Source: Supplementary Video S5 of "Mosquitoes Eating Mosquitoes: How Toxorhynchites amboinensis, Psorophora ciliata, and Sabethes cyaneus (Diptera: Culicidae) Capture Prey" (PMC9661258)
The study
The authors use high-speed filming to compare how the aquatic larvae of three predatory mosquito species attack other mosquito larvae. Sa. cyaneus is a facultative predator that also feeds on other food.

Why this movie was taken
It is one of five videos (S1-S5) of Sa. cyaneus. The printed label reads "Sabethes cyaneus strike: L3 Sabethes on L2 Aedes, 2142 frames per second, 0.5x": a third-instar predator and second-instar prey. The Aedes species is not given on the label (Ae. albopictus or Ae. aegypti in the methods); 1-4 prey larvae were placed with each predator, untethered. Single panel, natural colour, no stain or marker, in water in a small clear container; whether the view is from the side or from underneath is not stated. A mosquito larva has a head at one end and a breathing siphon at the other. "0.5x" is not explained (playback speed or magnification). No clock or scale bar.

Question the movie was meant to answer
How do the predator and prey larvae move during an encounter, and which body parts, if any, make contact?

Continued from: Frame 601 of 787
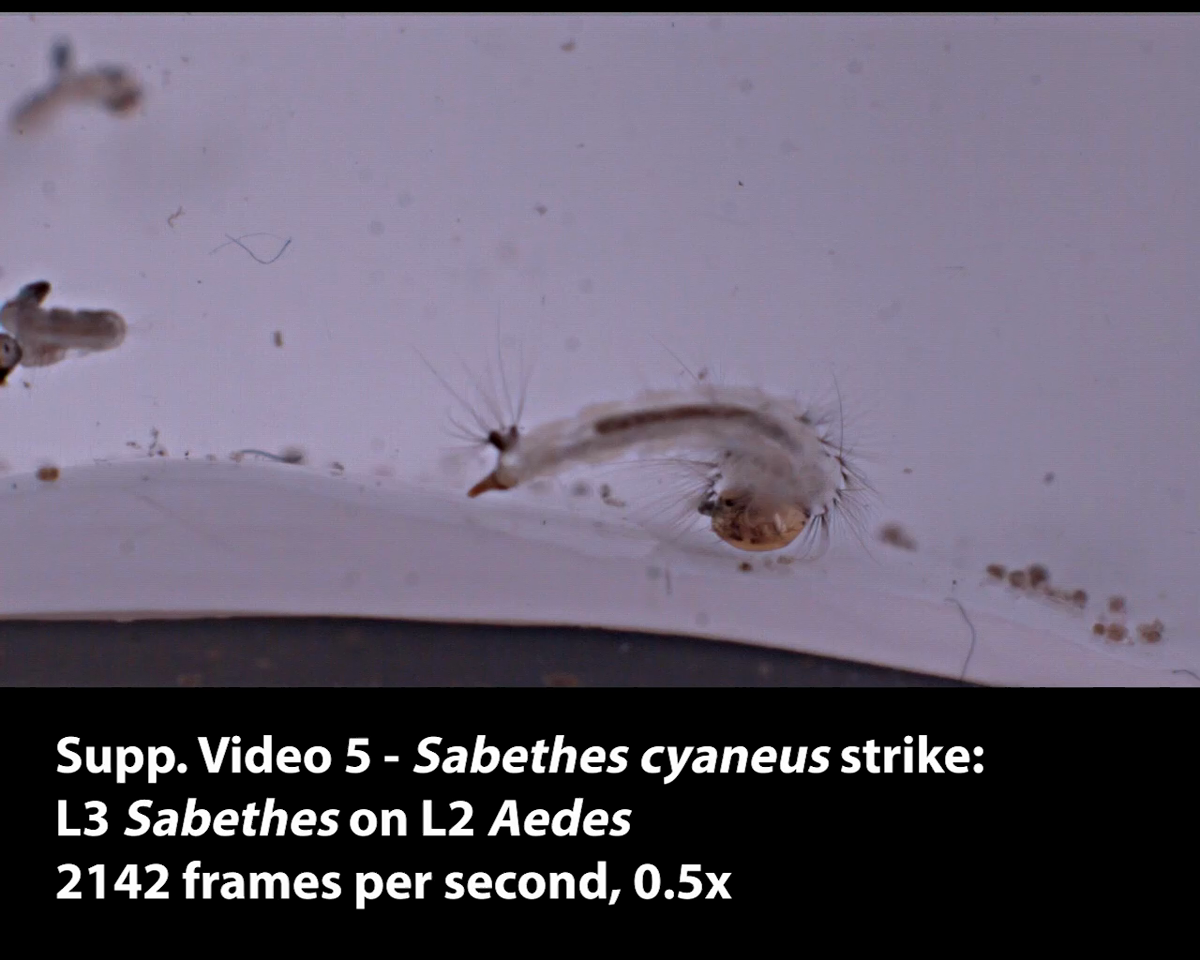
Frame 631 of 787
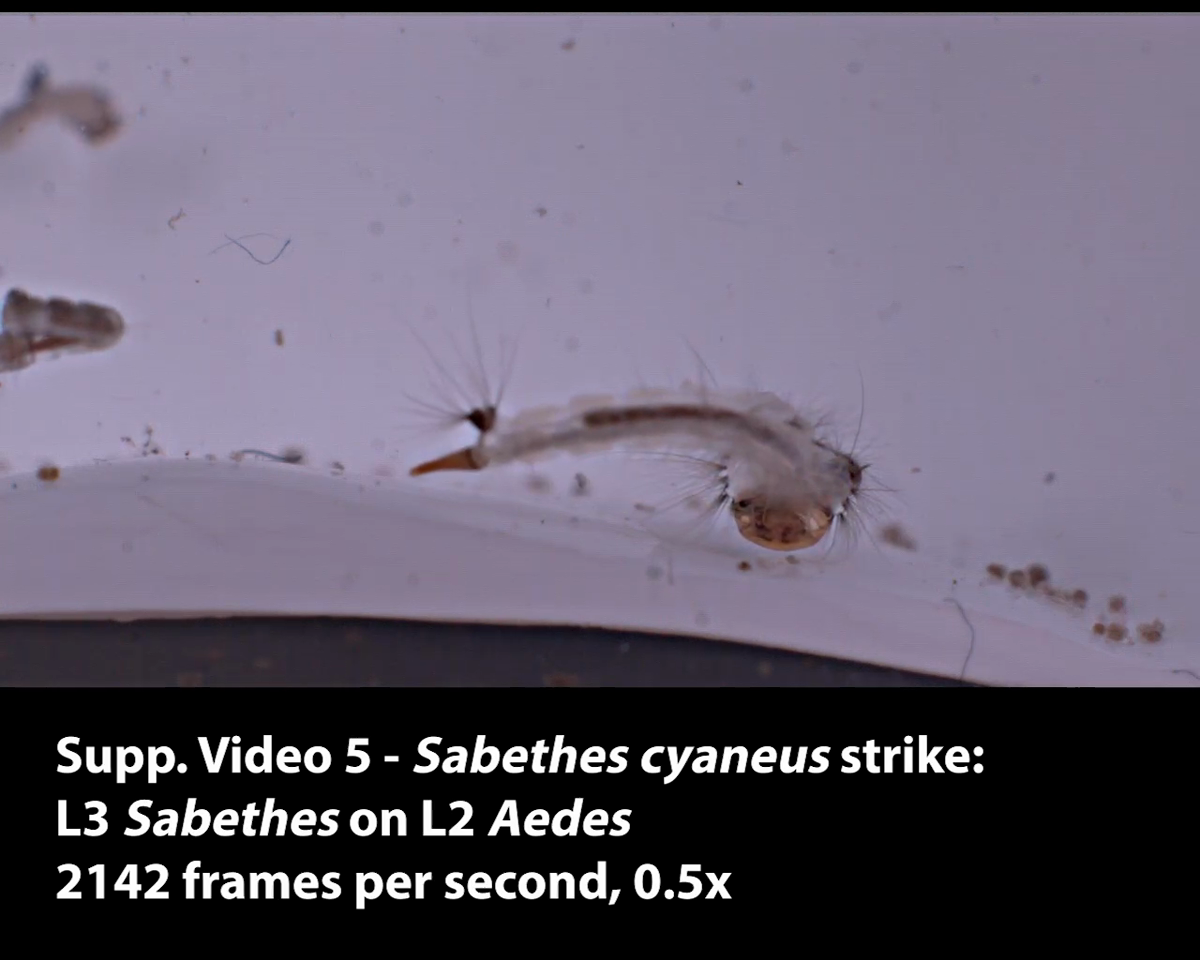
The *Sabethes* has nearly finished straightening its tail half, while its front end keeps the hook made by the strike. Over about 14 milliseconds, at one movie frame per camera frame, its siphon moves steadily outward and levels toward the abdomen's line, and the head eases slightly the other way. Inner-side muscles of the abdomen are probably now mostly relaxed, with those behind the head still shortened, as if keeping the mouthparts on a catch.

The predator's front end also turns, until its thorax shows tufts evenly on both sides. As it turns, the prey's dark siphon sinks into the outline of the predator's face, so the rotation probably hides it; being drawn farther in is also possible. Late on, the second *Aedes* probably reappears from behind the opposite edge of the thorax, as a small brown, rounded surface with a dark spine like the antenna on its head. The larva would then be folded across the predator's far side, tail at the face and head beyond the thorax. No struggle or swallowing is visible.

The first *Aedes* continues its third stroke, its raised siphon leaving view at the end.

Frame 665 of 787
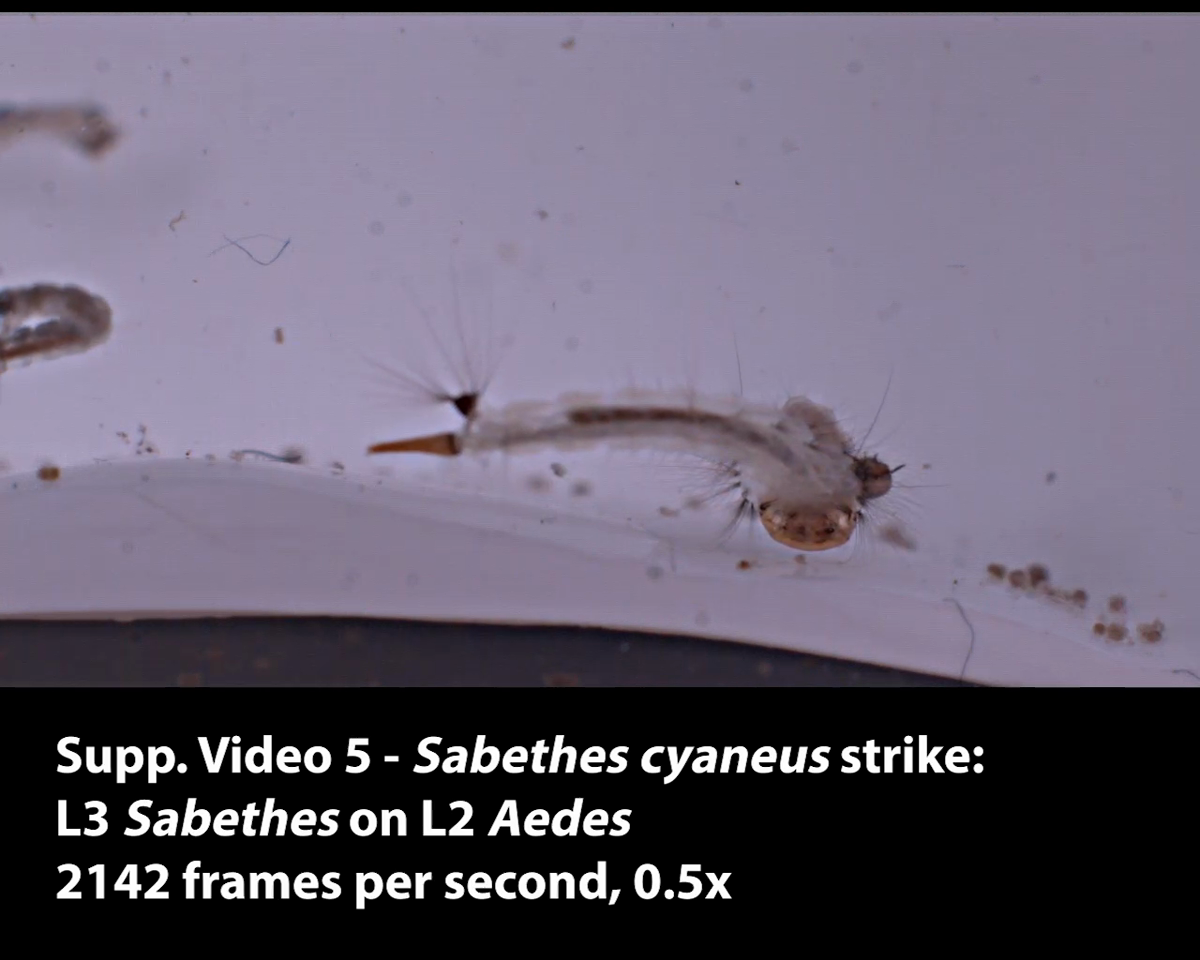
The second *Aedes* is still with the predator, folded against the far side of its thorax. Its brown head capsule comes fully into view with dark spines, probably its antennae, while a lumpy grey bulge, probably its bent trunk, rises steadily along the predator's back.

As the *Sabethes* straightens further, its siphon extends and levels with the abdomen and its hooked front shifts the other way. The prey's head travels with that front end over about 16 milliseconds, at one movie frame per camera frame. This fits a hold on the hidden tail end, last seen at the predator's face, but water drag or entanglement could also carry it along, and the mouthparts are unresolved. The trunk bulge may be the prey's own bending, or tissue uncovered as the predator rolls; no clear escape stroke is visible.

The first *Aedes* keeps its bend, now opened into a rounder loop, as its wriggling continues.

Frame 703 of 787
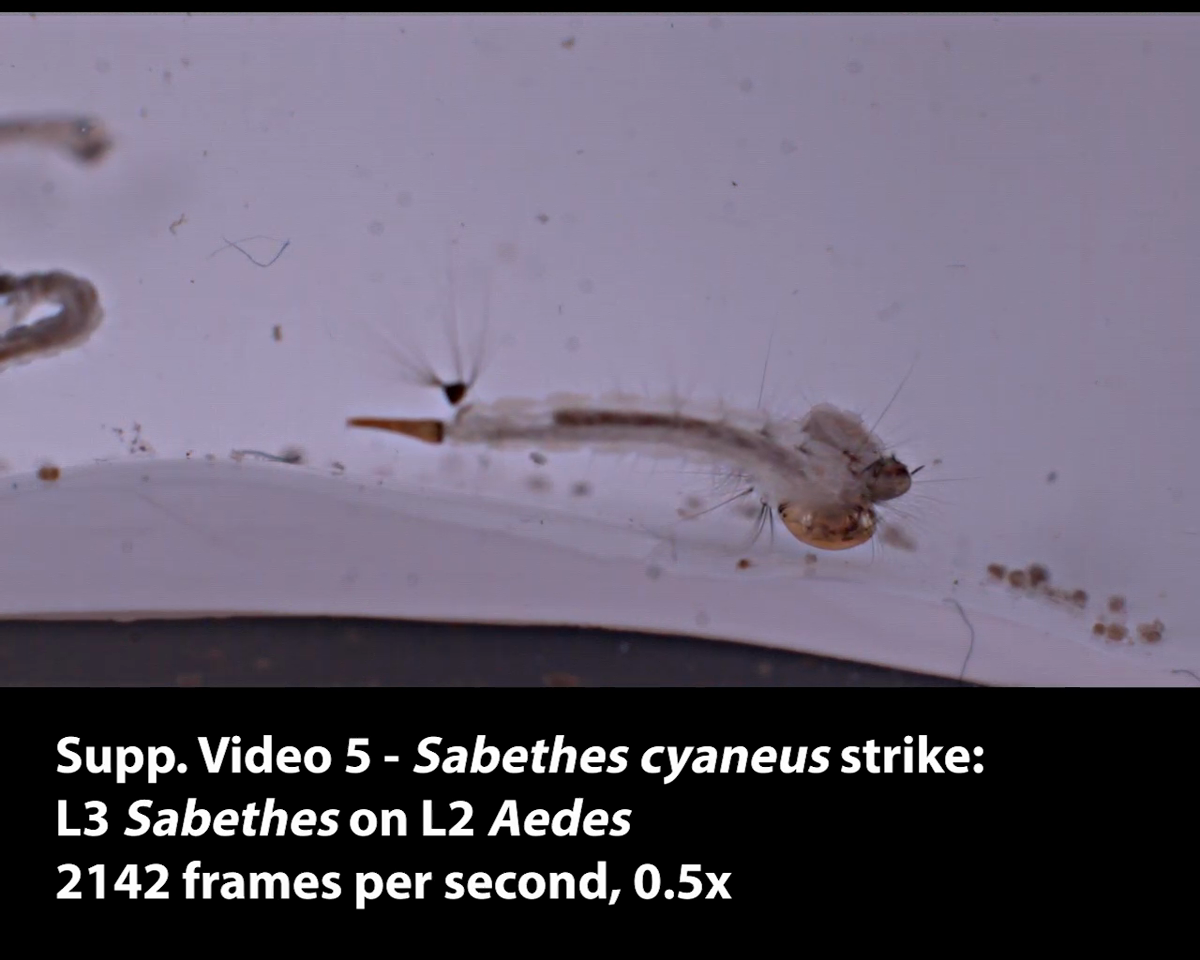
The *Sabethes* slowly uncoils the rest of its tail half and keeps the second *Aedes* at its hooked front. Over about 18 milliseconds, at one movie frame per camera frame, its siphon extends away from its head and tilts past level, and its head and thorax shift the opposite way. This gradual opening, much slower than the strike, fits relaxing inner-side muscles and elastic recoil, perhaps with some shortening along the outer side. The neck bend persists, probably by sustained contraction.

The prey's brown head capsule is now more distinct beyond the predator's thorax. Both the capsule and the lumpy trunk behind it move with the predator's head by nearly the same amount, which strengthens the case for a hold, although the mouthparts stay hidden and entanglement remains possible. The bulge no longer rises relative to the predator, and no escape stroke shows: the prey may be restrained, exhausted or injured.

The first *Aedes* keeps its loop and edges farther away.

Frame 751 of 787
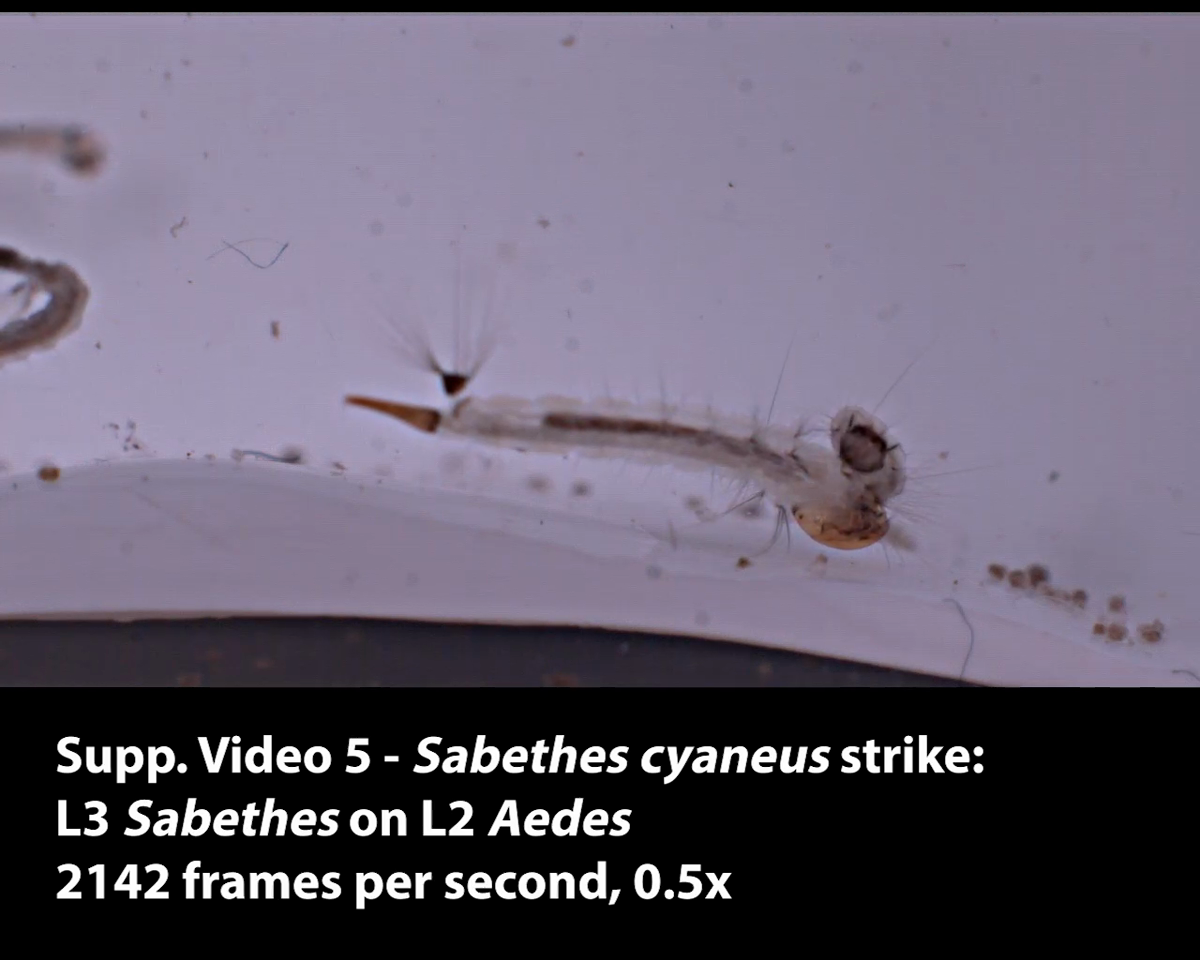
The second *Aedes* moves again against the predator's thorax: its head turns from pointing outward to nearly end-on, so the brown capsule now appears ringed by its pale thorax and bristles. Over about 22 milliseconds, at one movie frame per camera frame, the head first barely changes, then rotates and swings toward the predator's back, most clearly in the second half. The lumpy trunk bulge disappears behind it as it turns.

The *Sabethes*'s head shifts slightly the opposite way, so simple carrying cannot explain this. The prey is probably bending or twisting with its own muscles, which weakens my suggestion that it was exhausted or injured; a pull or rotation by hidden mouthparts could also contribute. It still does not separate from the predator, consistent with a hold near its tail, but the grip remains unseen.

The *Sabethes* tilts its siphon a little further as its abdomen straightens, keeping its front hooked. The first *Aedes* edges farther away, still looped.

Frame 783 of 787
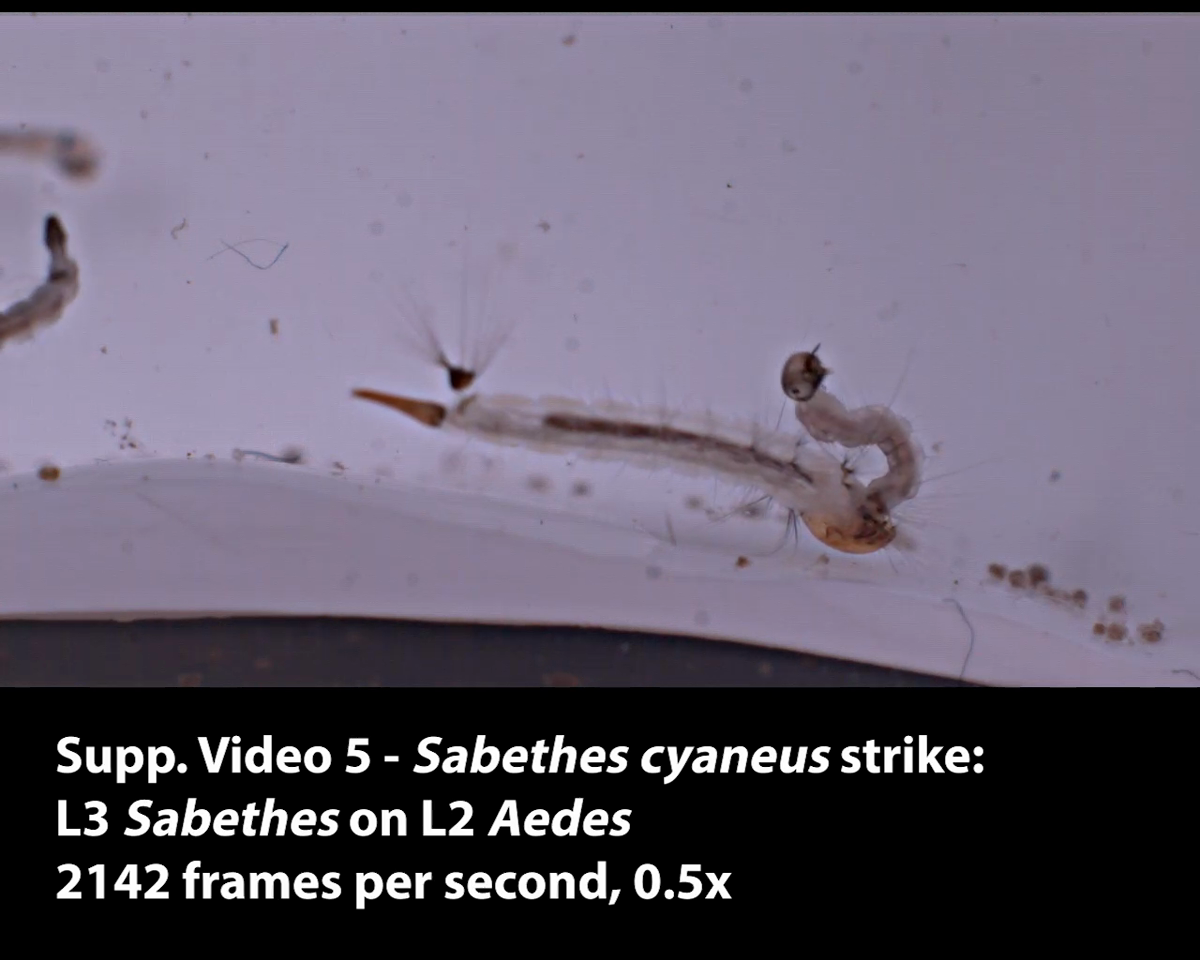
The second *Aedes* is alive and struggling, but it stays anchored at the predator's head. Over about 15 milliseconds, at one movie frame per camera frame, its head first turns nearly in place, then swings steadily out past the predator's back by about two of its own head widths. Its front trunk unfolds behind it into an arch, probably as its own longitudinal muscles shorten on one side and relax on the other.

A clear gap now separates this arch from the predator's thorax, while the rear of the prey still runs into the predator's face. The *Sabethes* barely moves its hooked head. This favours a mouthpart grip near the prey's tail over entanglement or pressing by the body, and rules out my earlier idea that the prey was exhausted. The mandibles remain unresolved, and no swallowing is visible.

The first *Aedes* opens its loop and swings its siphon outward, as at the end of its first stroke.

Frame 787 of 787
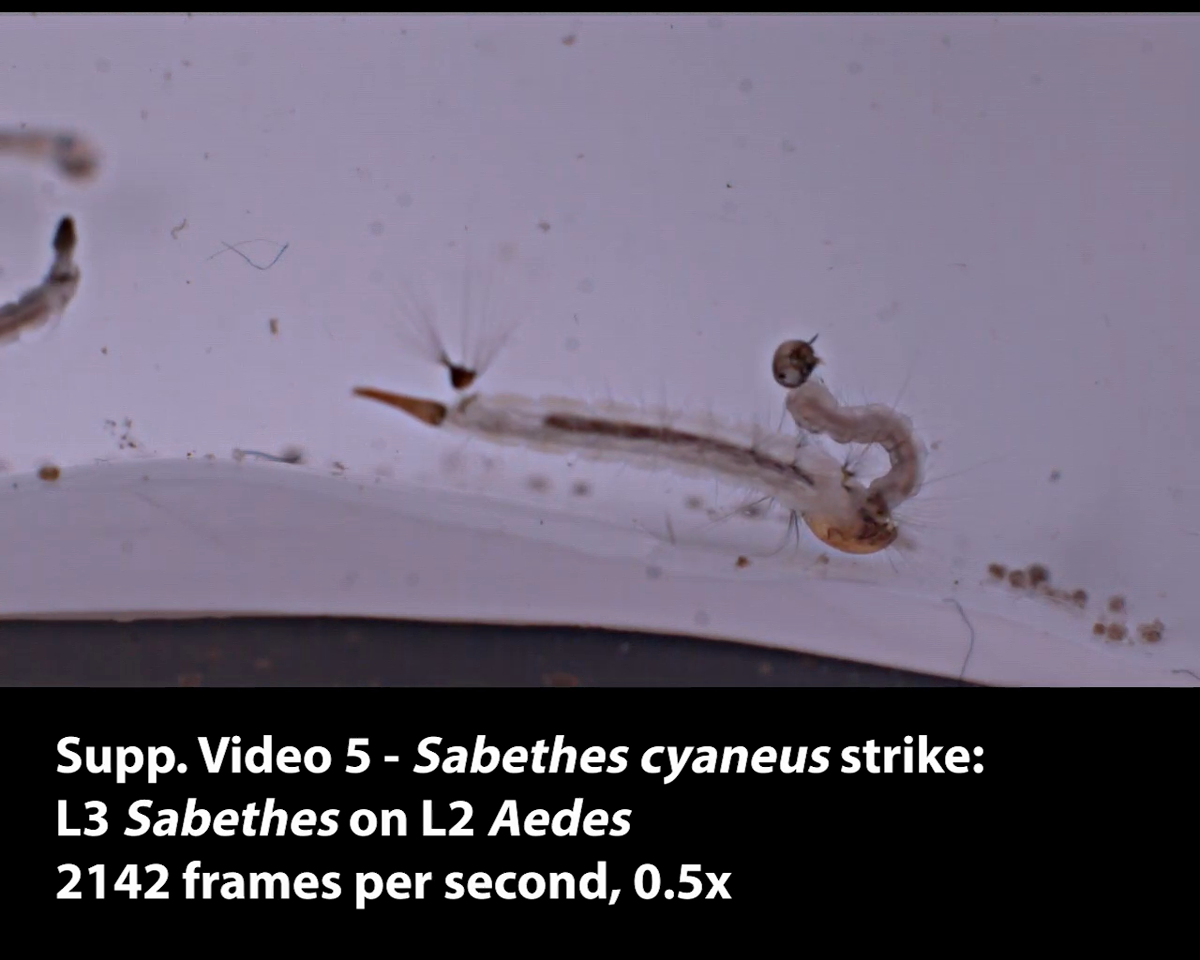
The second *Aedes* keeps pulling against its anchor as the movie ends. Its head moves about a third of its own width farther from the predator's back in roughly 2 milliseconds, at one movie frame per camera frame, and its front trunk extends behind it, probably by continued one-sided contraction. The rear of its body still runs into the predator's face, and the *Sabethes* shows no visible change: its front stays hooked and its abdomen almost straight. The motion is therefore the prey's own, and the predator's front end alone is enough to hold it for now.

Across the movie, the lasting contact is between the predator's mouth region and the prey's rear. The siphon folded in during the strike but left while the prey stayed, so it is not needed to keep hold, though it may have helped pen the prey in. The bite itself and the prey's fate remain unseen.

The first *Aedes* keeps swinging its siphon outward, still wriggling freely.

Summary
A legless larva bends by shortening longitudinal muscles on one side against its fluid-filled body. The *Sabethes* uses this to bring its mouthparts to prey near its tail. Times assume one movie frame per camera frame. For about 193 ms its head and trunk stay nearly still while the first *Aedes* wriggles with bends on alternating sides and the second folds behind the predator's tail. The predator's siphon then starts to swing, its head follows about 11 ms later, and both ends curl around the second larva's hind end, the main double fold taking only about 7 ms. Siphon tip and face reach the prey's tail at about 215 ms, and the curl is complete by about 217 ms. It holds until about 250 ms. The tail half then opens gradually over roughly 100 ms, while the front stays hooked, probably by sustained contraction. The second *Aedes* starts a bend at about 225 to 230 ms, disappears behind the predator, then re-emerges and struggles until the movie ends at 367 ms, with its rear still at the predator's face. The first *Aedes* keeps wriggling and is not attacked.

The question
The movie answers this largely. It shows the movements well: the predator waits (to about frame 411), moves its siphon first (about 413–439), curls head and tail together (about 439–465), holds (to 533), then opens its tail half while keeping its front bent (533–787). The prey wriggles, folds and later pulls away without separating. The prey's bristled tail end is met in view by the predator's siphon tip at frame 459 and covered by its face at frames 461–463, while the prey's tail has hardly moved. The lasting contact is between the predator's mouth region and the prey's tail end: the prey's dark siphon stays at the face as the predator's siphon leaves (541–617), and at 783–787 the prey's front swings free while its rear stays anchored. The bite and mandibles are not resolved, so a mouthpart grip is inferred, and a single view cannot prove that overlapping parts touch.

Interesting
The *Sabethes* moves its tail before its head and also releases its tail first. The siphon and tail may briefly pen prey until the mouthparts hold. Two other strikes in the same series (Videos S1 and S4) show a similar order, with the siphon swept across the prey, the head closing on it, and the tail opening first. I am confident of the sequence, less of the function. Filming from two angles, and comparing capture success with the siphon shortened or sham-handled, would test it.

The *Sabethes* shows no reaction to nearby movement for most of the wait, then strikes after the second *Aedes* has slid its tail along the predator's mid-abdomen. Touch on bristles or local water movement could be the trigger, but one strike makes this a weak guess. A fine probe or water jet, with selected bristles trimmed, could separate these cues.

The second *Aedes* shows no clear escape bend until roughly 35 ms after the predator's siphon starts moving, and 10 to 14 ms after the predator's face reaches its tail. It may not detect the strike until touched, or be restrained already; its hidden trunk makes this uncertain. Measuring response delay to a mimicked strike, with and without its tail held, would distinguish them.

